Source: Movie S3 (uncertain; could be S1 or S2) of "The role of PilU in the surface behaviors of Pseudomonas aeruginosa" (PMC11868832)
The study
The authors compare Pseudomonas aeruginosa PAO1 strains with and without the type IV pilus (TFP) motor proteins PilU or PilT, using pilus labelling and single-cell tracking, to study how these proteins affect behaviour on surfaces.

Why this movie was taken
It is an example of bacterial surface behaviour for one strain: WTm (S1), ∆pilUm (S2) or ∆pilTm (S3, the best guess). All three carry an arabinose-inducible pilA S99C plasmid for pilus labelling. One bright-field panel, grey, with no fluorescent marker, so pili are not visible. In these experiments cells sit on glass in a flow cell at 30°C, in FAB medium with glutamic acid and arabinose, flowing at 3 ml/h. The movie legend gives 30 s between frames (the methods say 3 s for bright-field recording); at 30 s, 440 frames cover about 3.7 h. No clock is printed. Scale bar 5 µm.

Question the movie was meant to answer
How do individual cells of this strain behave on the surface over time, and do they change position?

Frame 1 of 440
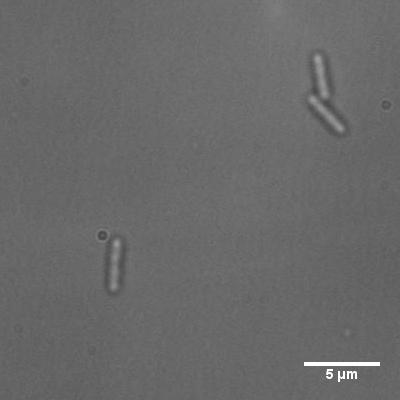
These Pseudomonas aeruginosa cells are at an early, sparse stage of surface colonisation: three separate rods lie flat on the glass, each about 3 to 3.5 µm long, with most of the surface around them empty. From other work, this species crawls (twitches) using type IV pili, polar filaments of PilA subunits. The motor PilB polymerises PilA to extend the pilus, the tip sticks to the surface, and PilT drives depolymerisation, which pulls the cell forward. PilU assists retraction, especially under load, but depends on PilT. A cell also carries a polar flagellum that can spin or tilt it while it is attached. Without PilT, cells keep many pili they cannot retract, so they should stick but not crawl; without PilU, pili still retract, yet such mutants also fail to twitch in standard assays (PMC12607626). Both mutants should therefore look poorly motile beside wild type. The movie tests which of these behaviours this strain shows, while cells feed, grow and divide under gentle flow.

Two of the rods touch near their poles at an angle, as sisters do soon after separating, though a chance meeting would look the same. The third is alone, and its faint mottling along the length does not establish a division septum. Pili are unlabelled here, so retraction can only be inferred from displacement, and one frame cannot show whether any cell is moving.

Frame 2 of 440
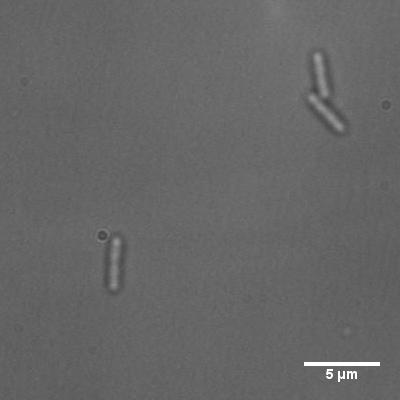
The three cells stay firmly attached and none of them crawls over this interval: each rod keeps its place and heading to within about 0.1 µm, and the touching pair holds the same angle at its contact. No pole swings or lifts either, so there is no sign of the flagellum spinning or tilting a cell, and the gentle flow does not dislodge any of them.

In other work, free P. aeruginosa pili retract at roughly 0.5 to 1 µm per second, but a cell body being dragged moves more slowly, at about 0.1 to 0.3 µm per second (PMC11125545). A sustained pull would still show even if the frames are 3 s rather than 30 s apart. The stillness fits a strain that cannot retract its pili, as expected without PilT, but twitching is intermittent and normal cells also pause, so one interval cannot identify the strain. Growth over so short a time would be too small to detect.

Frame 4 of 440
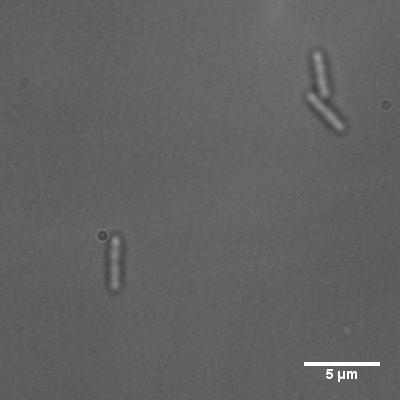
The cells remain anchored without crawling, but the lone rod pivots very slightly on its attachment. Its axis turns by about 3° in the same direction over two successive steps while its centre holds still. Each pole shifts by no more than about 0.1 µm relative to the stuck particle beside it, so this is close to the limit of what can be resolved. Slack in the adhesive contacts, nudged by Brownian motion or flow, probably allows this. A weak pilus or flagellar force could do the same, but nothing here amounts to a pull that carries the cell body forward.

The touching pair keeps its contact and angle, so neither cell is pulling away from or sliding along the other. Continued adhesion without travel still fits loss of PilT, but two more intervals cannot exclude a pause in a twitching strain. The lone cell's faint darker midzone is no clearer evidence of a septum than its earlier mottling.

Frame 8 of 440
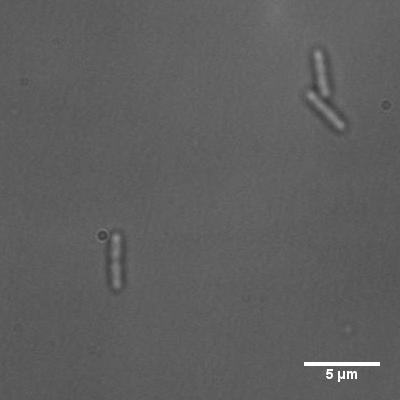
The lone cell is probably preparing to divide. The darker midzone that was ambiguous earlier now stays at mid-length through successive frames and splits the body into two nearly equal halves, so a septum is more likely than passing mottling. In other work, FtsZ assembles at midcell and recruits the enzymes that build the septal wall, with the outer membrane drawn in alongside. A focus shift could deepen this contrast too, and the halves still share one straight axis, so separation has not been shown.

The same cell pivots by another 2 to 3°, its pole farther from the stuck particle shifting by under 0.2 µm, which fits slack in its attachment better than a pilus pull. The touching pair keeps its contact and angle. No cell travels, so failed retraction remains plausible, though a pause is not excluded. Any elongation is still too small to separate from measurement error.

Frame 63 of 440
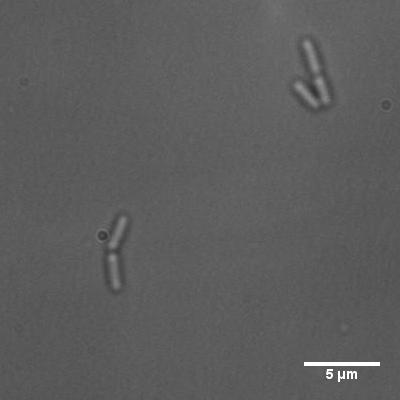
All three cells grow and divide, and one newborn daughter moves about before it leaves the surface. The lone rod's midzone was indeed a septum: its halves, initially in line, hinge to roughly 30° apart while their new poles stay together, as expected once the shared wall is split. The lower cell of the touching pair splits next, and its neighbour constricts into two nearly collinear halves. Each lineage lengthens by roughly a third or more, which fits 30 s frames (about 27 min); 3 s frames would require implausibly fast growth.

The lower cell's outer daughter first pivots on its old pole: between frames 48 and 49 its new pole swings about 1.2 µm away from its sister. It then swings back with that end blurred (frames 52–54), probably tilted off the glass. Between frames 54 and 55 the whole cell shifts about 1.3 µm and lies flat beside its sister, and it is gone by frame 60. Growth cannot do this, and the old pole evidently held until the last shift. Flagellar torque, flow on a weakly held cell or a brief pilus pull could; the first two need no PilT. The remaining cells shift by up to about 1 µm, gradually and in contact, so growth and pushing explain this better than twitching. Loss of PilT remains plausible but unproven.

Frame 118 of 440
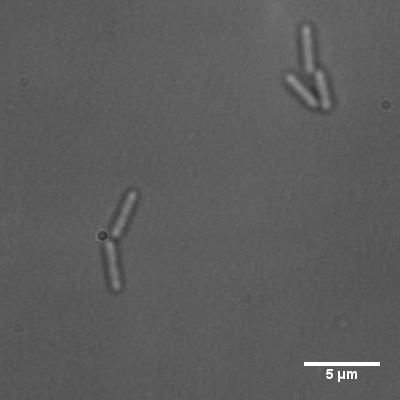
The five remaining cells put on biomass without dividing or leaving, and their growth accounts for the movement. Each lengthens by roughly 30 to 45% over about 27 min, which implies a doubling time of about an hour at 30 s per frame. In the pair beside the particle, the lower sister's outer pole stays in place while its other end advances about 0.8 µm. Its sister is pushed along as it also elongates, so that sister's free pole ends about 1.7 µm away, close to the two length gains combined. The shift is gradual, with no pilus-like jump.

In the other group, the constricted cell has finished dividing: from about frame 100 its daughters lose their shared axis, and the upper daughter's new pole slips beside its sister's. Probably the split septum freed the poles, and elongation against adhesive contacts made the chain buckle. The continued lack of crawling fits weak or absent retraction, but since strains lacking either PilT or PilU twitch poorly in other work, it does not favour one over the other, and pili remain unseen.

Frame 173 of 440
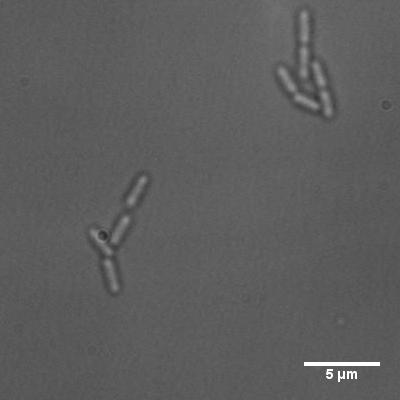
All five cells complete another round of growth and at least reach late division, and all their progeny stay on the glass. The pair beside the particle goes first: midcell constrictions appear by about frame 136, and the halves then separate. The trio follows, with one cell bowing before its daughters hinge to nearly 30° apart; the uppermost cell's halves remain in line and may still share a septum. This staggered timing broadly follows the order of the previous divisions, so each lineage is probably running its own cycle of about an hour at 30 s per frame.

Growth again explains the displacement. The lower pair's outermost pole stays almost fixed while its inner daughter is driven past the particle and swings aside, probably because it is wedged between its sister and the neighbour. The far pole of that neighbour advances about 1.2 µm gradually. Cells spread only as their chains lengthen, and none crawls independently, which again fits poor retraction without telling loss of PilT from loss of PilU.

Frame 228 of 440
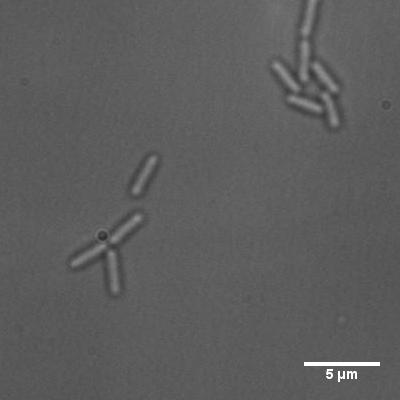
All ten cells stay on the glass and grow, and none starts a new division. The four near the particle lengthen by a quarter to a third in 27 min, slightly slower than the earlier pace. In the other group, the right-hand sisters no longer share an axis and their new poles slip side by side, so their wall from the last round has split. The uppermost sisters bend at their junction as growth carries the outer one partly out of view.

The inner daughter near the particle swings roughly 80°, mostly by frame 191, while its pole stays beside its sister's. That pole probably acts as a hinge, with crowding and weak adhesion elsewhere letting the body turn; flow or a flagellar nudge could help.

The outermost cell near the particle weakens my statement that cells spread only through growing chains. Both its poles shift outward, including about 0.5 µm between frames 191 and 201, doubling the gap to its sister to roughly 1.6 µm. Elongation alone cannot do this: flow after adhesion slipped, or a brief pilus pull, could. Complete loss of retraction remains plausible but less secure.

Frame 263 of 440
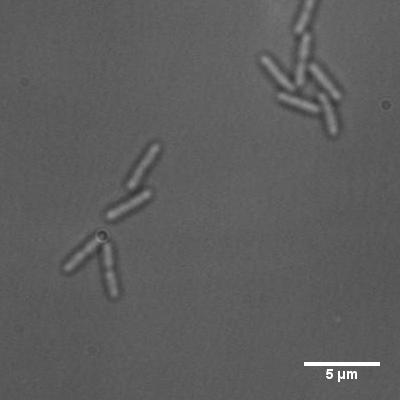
One inner cell beside the particle breaks away from its neighbours and shifts bodily, the first such displacement by a long-settled cell rather than a newborn. Until about frame 254 its near pole stays by the particle; by frame 263 the whole rod sits roughly 1 µm farther off, almost touching the outermost cell. About half of this comes in one minute, between frames 254 and 256. Growth cannot explain this, because both poles move the same way and a gap opens behind. The motion is oblique to its long axis, and in the second half the trailing pole moves more than the leading one. That fits an adhesive contact slipping under flow, or a flagellar nudge, better than a simple pull from the leading pole, but a pilus retraction is possible. Loss of PilT is therefore not established by stillness alone.

The cell below the particle clearly constricts at midcell, so it is probably completing its septum. In the other group the uppermost sisters' new poles slip side by side, consistent with separation, as growth spreads the cluster. No cell leaves the surface.

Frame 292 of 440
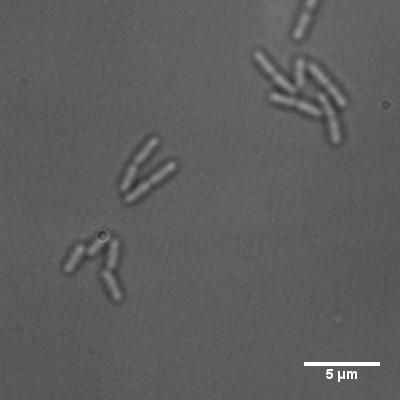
Division spreads through both groups, and a newborn daughter again leaves the surface. In the cluster away from the particle, the central cell constricts and its halves bend apart by frame 282. The outer half swings aside by frame 287, stands on end as a compact bright spot at frame 288 and is gone at 289, so it went from lying flat to absent in about a minute at 30 s per frame. A freshly freed pole with few adhesive contacts probably let it rise on its other pole before its flagellum or the flow carried it off; in other work flagellar rotation promotes departure in flow (PMC12802323). By the particle, the two lower cells split and their halves hinge, while the upper two and both left-hand cluster cells constrict.

The rod that broke away earlier keeps moving in much the same direction, now more nearly lengthwise and past its neighbour. Both poles shift about 1.5 to 2 µm after frame 277, too far for its modest elongation to explain. The gradual pace suits flow dragging a loosely held cell, but brief pilus pulls could add up to it, so loss of PilT remains uncertain.

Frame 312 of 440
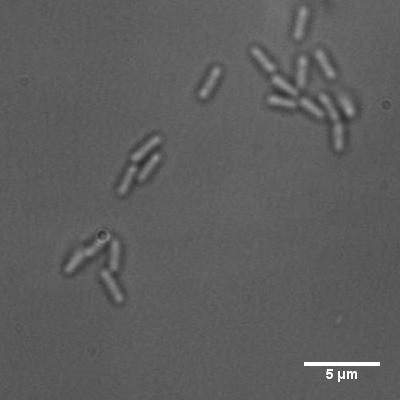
The daughter of the wandering rod now travels alone across the glass, the strongest sign of active motility so far. Its dividing parent first advances about 2 µm as a joined pair; between frames 303 and 304 the sisters part, and the inner one stays put. The outer one moves roughly lengthwise for about 5 µm by frame 312, curving slightly and slowing after frame 309. It does not stay flat throughout: at frames 306 and 307 it is shortened and blurred, so it probably lifts partly off the glass, then lies flat again from 308. Pilus retraction near its leading pole could tow both cells until the septum gave way. Flow or a flagellum remains possible, the more so because the cell is partly lifted during the run, but my earlier preference for passive dragging looks weaker. One mobile lineage could fit ∆pilU or an often-idle wild type as well as a slipping ∆pilT cell.

Most other constricted cells split. The right-hand cluster sisters spring apart between frames 309 and 312; the lower one blurs, probably tilting off the glass as the first lost daughter did. The uppermost pair's outer sister moves out of view or off the glass between frames 299 and 300.

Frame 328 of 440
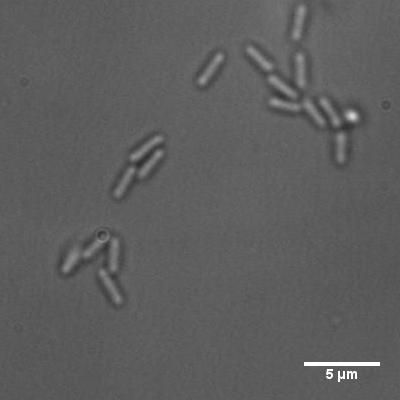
Freshly separated daughters are losing their flat grip on the glass, with different outcomes. In the right-hand cluster, the blurred lower sister was indeed tilting: by frame 314 it stands on end, a compact bright spot because light now passes along the rod. It stays upright and wobbles slightly, so it is probably held by one pole. In other work, type IV pili let wild-type P. aeruginosa stand and "walk" upright, but this cell hardly moves, and polar adhesion plus flagellar torque or flow could also raise it. Its sister shifts and turns at frame 315 and is gone by 316, the latest newborn to leave.

Near the particle, the outer of the already separated lower-left sisters blurs increasingly at its inner end, so it too is probably lifting while its other pole grips.

The lone traveller drifts about 1 µm farther, then stops by frame 320, still lying flat and growing. Its run was therefore a brief episode, compatible with either intermittent twitching or slipping that ended when adhesion renewed; PilT status remains open.

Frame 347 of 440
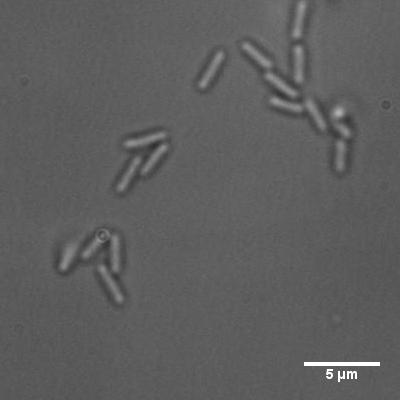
The upright daughter in the cluster away from the particle stops standing still. It holds its place to about frame 337, leans over by frame 341 so that its elongated side shows, and is again a compact, end-on spot by frame 347, roughly 1 µm away and over part of its neighbour. Walking driven by type IV pili could do this, but so could flagellar torque or flow acting on a pole whose grip has slipped. The neighbour shifts nearly 1 µm in the opposite direction between frames 341 and 347, probably displaced by contact.

In the middle trio, the upper cell swings about 20°, mostly between frames 337 and 341, as a lengthening sister presses toward its swinging pole. Growth probably loaded an adhesive contact until it gave way. The tilted cell near the particle still holds by one pole, and the former traveller only lengthens. No cell divides or leaves, and PilT status stays unresolved.

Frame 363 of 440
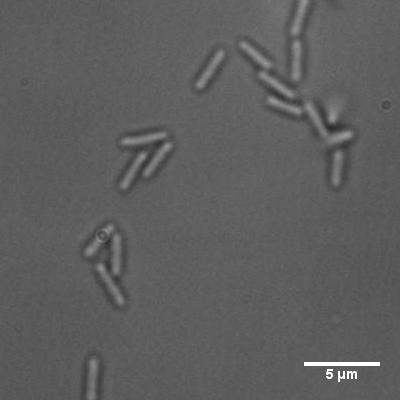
The one-pole-anchored daughter near the particle settles flat and travels away, the second clear episode of sustained movement by a single cell. Between frames 352 and 355 its free pole swings more than 90° to the other side while the gripping pole stays put. The cell then moves about 6 to 7 µm, nearly lengthwise and in focus, until it is partly out of view at frame 363. It averages roughly 1.5 to 2 µm per minute at 30 s per frame, far slower than a single retraction in other work, so intermittent pulls or slipping under drag remain possible. It heads away from the former traveller's route, so one steady flow direction explains both runs poorly. Active motility gains support, and loss of PilT looks less likely, though a flagellar contribution is not excluded.

In the other cluster, the upright daughter leans at frame 355, stands again, then leans once more, still held by one pole. Its underlying neighbour turns about 60°, mostly after frame 358, probably through contact or its own weak grip. Other cells mainly lengthen, and no new separation is clear.

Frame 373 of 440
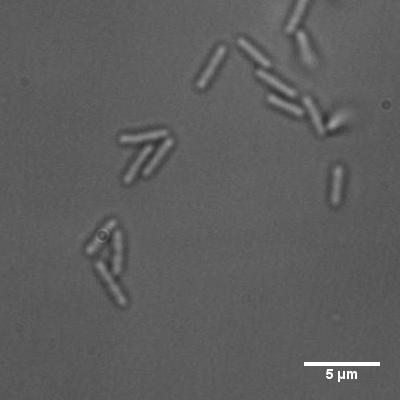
Surface grip is turning over again, with one cell leaving, two moving lengthwise and one lifting. Under the upright daughter, the flat neighbour briefly foreshortens at frame 365, lies flat at 366 and is gone by 368. The cell left leaning at almost the same anchorage is therefore probably the original upright one. Contact with it, flow or a flagellum could have broken the neighbour's weak adhesion.

The rod just beyond then glides about 1 µm away, mostly after frame 368. Both poles move the same way, so growth cannot explain it; slow pilus retraction or slipping under drag could. The earlier single-cell traveller also continues lengthwise, leaving view by frame 368.

In the uppermost group, the inner sister's pole slips beside its sister's while its other end swings and blurs by frame 373, so it is probably tilting off the glass while its inner pole still grips. Repeated lengthwise travel makes complete loss of retraction less likely, but does not identify the motor.

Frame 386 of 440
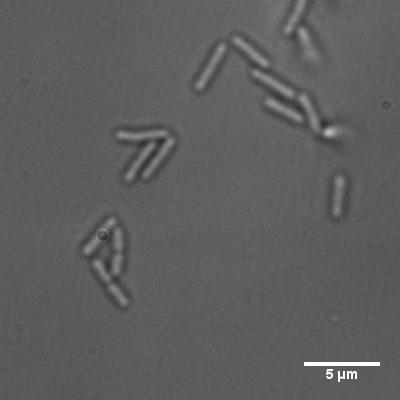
The two cells below and beside the particle enter another round of division. The side cell has a visible midcell notch from about frame 377 and the lower cell from about 379. By frame 386 both constrictions are deep, but the halves remain nearly in line, so their septa may not have split yet. This comes at least roughly 45 min after the group's last separations at 30 s per frame, close to the earlier cycle.

The leaning daughter pivots on its gripping pole: its lean swings about 40° by frame 382, then it looks brighter and more compact, so it is probably standing more upright. Its anchorage shifts only about 0.3 µm, so it is turning in place, perhaps by flagellar torque or flow, rather than walking.

The gliding rod continues about 0.7 µm lengthwise, faster at first and then slowing. Again both poles advance, which growth cannot explain, but slow slipping fits as well as pilus pulls. The tilted uppermost daughter keeps its grip and no cell leaves, so the pilus motor remains unidentified.

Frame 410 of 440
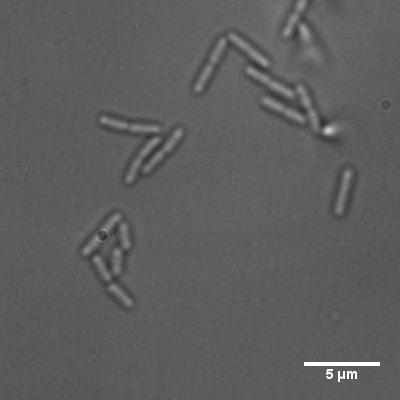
Division now spreads across both groups, and all the established cells keep their hold. The side cell by the particle splits, its daughters' new poles slipping past each other by frame 406. The lower cell's halves bend slightly and show a clearer gap, so their septum has probably split too. All three cells of the middle trio constrict, the upper one first, by about frame 402, and several rods in the other cluster notch at midcell.

The trio's upper cell turns about 10° and slides outward after frame 394. Its inner pole retreats about 0.6 µm, so elongation alone is insufficient; its lengthening neighbours probably wedge it aside, though a slow pilus pull could add to this.

The gliding rod's run ends: the pole that had been leading now stays put, while the trailing pole extends back the way it came by about 0.7 µm and the rod turns slightly. That is what growth from a fixed front end would give. The leaning daughter stays anchored, while the uppermost one blurs further, probably tilting more steeply. Another cell enters the edge of view near the cluster by frame 396, shifts, and is gone by 408. Such movement suits surface motility, but not a particular motor.

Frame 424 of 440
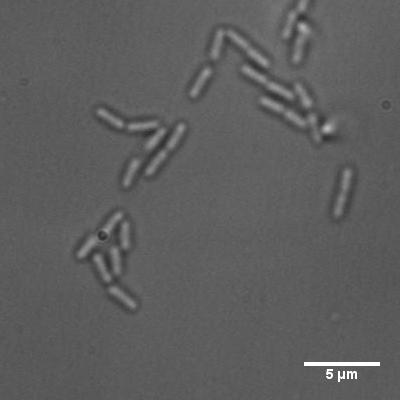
The divisions that began earlier now finish in quick succession, and all progeny stay on the glass. The rod over the particle splits and its daughters offset by about frame 419. The trio's middle cell, the upper-left rod of the other cluster and the rod beside the leaning daughter part between frames 419 and 422. The trio's upper sisters hinge further, while several neighbouring rods remain deeply constricted in line. This near-synchrony probably reflects shared ancestry and similar cycle lengths.

In the trio's middle cell and the upper-left rod, gaps of about 0.8 to 1 µm open between the new poles, too quickly for growth alone. Final wall cleavage probably releases strain built up between adhesive contacts, though brief pilus pulls could draw sisters apart.

The uppermost tilted daughter probably divides while still tilted. Between frames 418 and 419 its far half drops into focus as a flat, short rod, while the half at the old anchorage stays bright and compact, so still steeply raised. One rigid rod cannot be raised at one end and flat at the other, so the two halves are probably hinging at a split or nearly split septum, about one cycle after the cell was born. Losing the flat grip therefore need not stop growth or lead to detachment. The former glider starts to notch at midcell, and the leaning daughter stays anchored. The pilus motor remains unidentified.

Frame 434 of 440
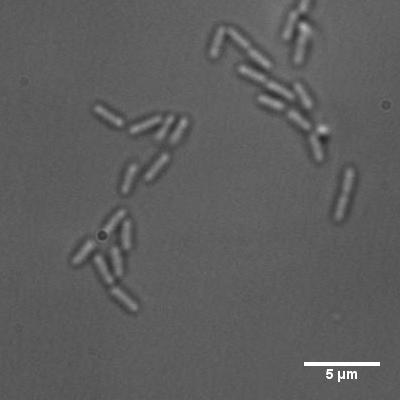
Separation again leaves a newborn daughter poorly anchored. In the cluster away from the particle, the lower sister of the newly split upper-left rod lies flat at frame 426, lifts one end at 427, shown by its blur, and is gone at 428. It leaves within about a minute at 30 s per frame, probably because flagellar torque or flow overcame its few contacts.

Two other newborns move while staying attached. The inner daughter of the trio's middle cell slides about 0.9 µm nearly lengthwise, mostly after frame 429, past its neighbour, while the cell it approaches turns roughly 15°. Its trailing end blurs as it goes, so it is probably partly lifted. The daughter beside the leaning cell moves steadily, fastest between frames 429 and 431, and ends about 1.3 µm farther from its sister. Both poles advance in each case, so growth is insufficient. Pilus pulls or slipping after contact with neighbours could explain it. The leaning cell becomes more compact but remains held.

The trio's lower pair and a rod in the right cluster separate, while the former glider stays constricted. The motor remains unidentified.

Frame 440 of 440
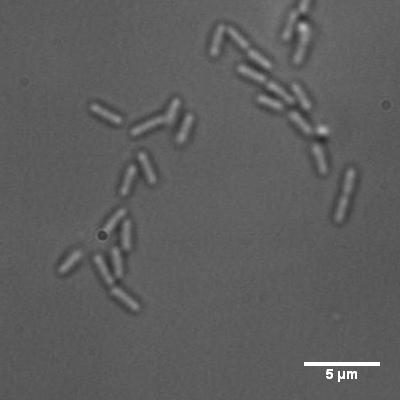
The recently divided daughters keep spreading in brief, separate movements, and no cell divides or leaves. Beside the particle, the left daughter moves about 1 µm nearly lengthwise, away from the group, mostly by frame 437. The trio's previously sliding daughter advances another 1 µm or so in roughly the opposite direction, while the rod by the standing cell moves about 0.8 µm farther away. Both poles advance in each case, so growth is insufficient, and one steady flow cannot explain such diverging paths. Brief pilus pulls, or contact forces and flagellar torque acting on weak adhesion, could. The trio's outermost newborn also blurs and brightens at its lower end from about frame 435 to 438, then lies flat again at 439, so it probably lifts one end and re-attaches.

One cell of the trio's lower pair turns about 65°, some 40° of it between frames 438 and 439. Its lower pole moves far less than its upper one, so a single contact probably gave way while another acted as a pivot.

Over the whole movie, cells do change position, but through growth, detachment and episodic movement, often after division. Frequent pauses alone fit impaired motility, yet without visible pili neither loss of PilT nor any other genotype can be assigned from this movie alone.

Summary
Rod-shaped P. aeruginosa cells attach flat to glass, grow and divide, and contact, flow, flagella or pili can then move the daughters. Times assume 30 s per frame. Three cells hold nearly still at first, and by about 31 min all have divided or constricted. One newborn pivots on its old pole, tilts, shifts about 1.3 µm and leaves (24–30 min). For the next hour, elongating chains pushing against adhesive contacts explain most displacement, with cells doubling in about an hour. Settled cells shift independently from near 95 min, clearly by 128–131 min. A daughter then travels about 5 µm alone (151–156 min), partly lifted midway, and another, first held by one pole, goes 6–7 µm (about 177–182 min). Other newborns tilt, stand on end or detach. A further division wave runs from about 188 to 217 min, followed by short, diverging slides. About 27 cells remain at the end, in loose, expanding groups. In other work, PilT-driven pilus retraction powers such crawling; here its contribution is unseen.

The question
Cells do change position, but mostly by growth and division, with long stillness broken by brief episodes. Frames 1–8 show stable adhesion, and frames 63–173 growth-driven spreading. Frames 48–60, 251–312 and 352–363 show bodily displacement that growth cannot explain, and frames 434–440 show diverging slides that one steady flow cannot explain. The paper's two other 30 s movies place this strain. In the livelier one, shifts of over 2 µm within 10 min occur about once per cell-hour, roughly ten times as often as here, so this is very unlikely to be typical wild type. In the quieter one, no surface-attached cell makes a solo run and cells pile into tight clusters. The simplest ordering is therefore wild type, then this movie, then ∆pilT, which would make this movie ∆pilU. That is an inference from three unlabelled examples. Slipping, contact and flagellar torque could also move a ∆pilT cell, and pilU mutants, though their pili retract, do not twitch in standard assays (PMC12607626).

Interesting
1. Newborns are the cells most often lost (frames 59–60, 288–289, 315–316, 427–428), each within about 10 min of parting and usually after tilting or standing up. Only one older cell is clearly lost within view (366–367). A fresh pole may have few adhesive contacts, or one sister may inherit the flagellum, whose rotation promotes departure in flow (PMC12802323). I am fairly confident of the pattern, but not of the cause. Labelling flagella and pole age, and repeating without flow or in a flagellar mutant, would test it.

2. One daughter stays tilted or upright for about an hour (frames 310–440), mostly pivoting near one anchorage, with no visible division while neighbours divide. Polar pili or another polar adhesin could hold it. Its division may be hidden rather than arrested, because an end-on cell hides its septum, and a second tilted cell, in the uppermost group, probably divides while tilted (418–419). Pilus labelling, ∆pilA and three-dimensional imaging would help.

3. Independent movement becomes commoner late. Shifts over 0.3 µm between frames make up about 0.1% of tracked cell steps in frames 118–228 and about 1% afterwards, so the rise is not only a matter of more cells. Crowding, time on the surface or arabinose-induced PilA might cause it. Confidence is low, because tracking is less reliable among touching cells and the first newborn already moved at 24 min. Isolated cells compared across induction times would distinguish these.

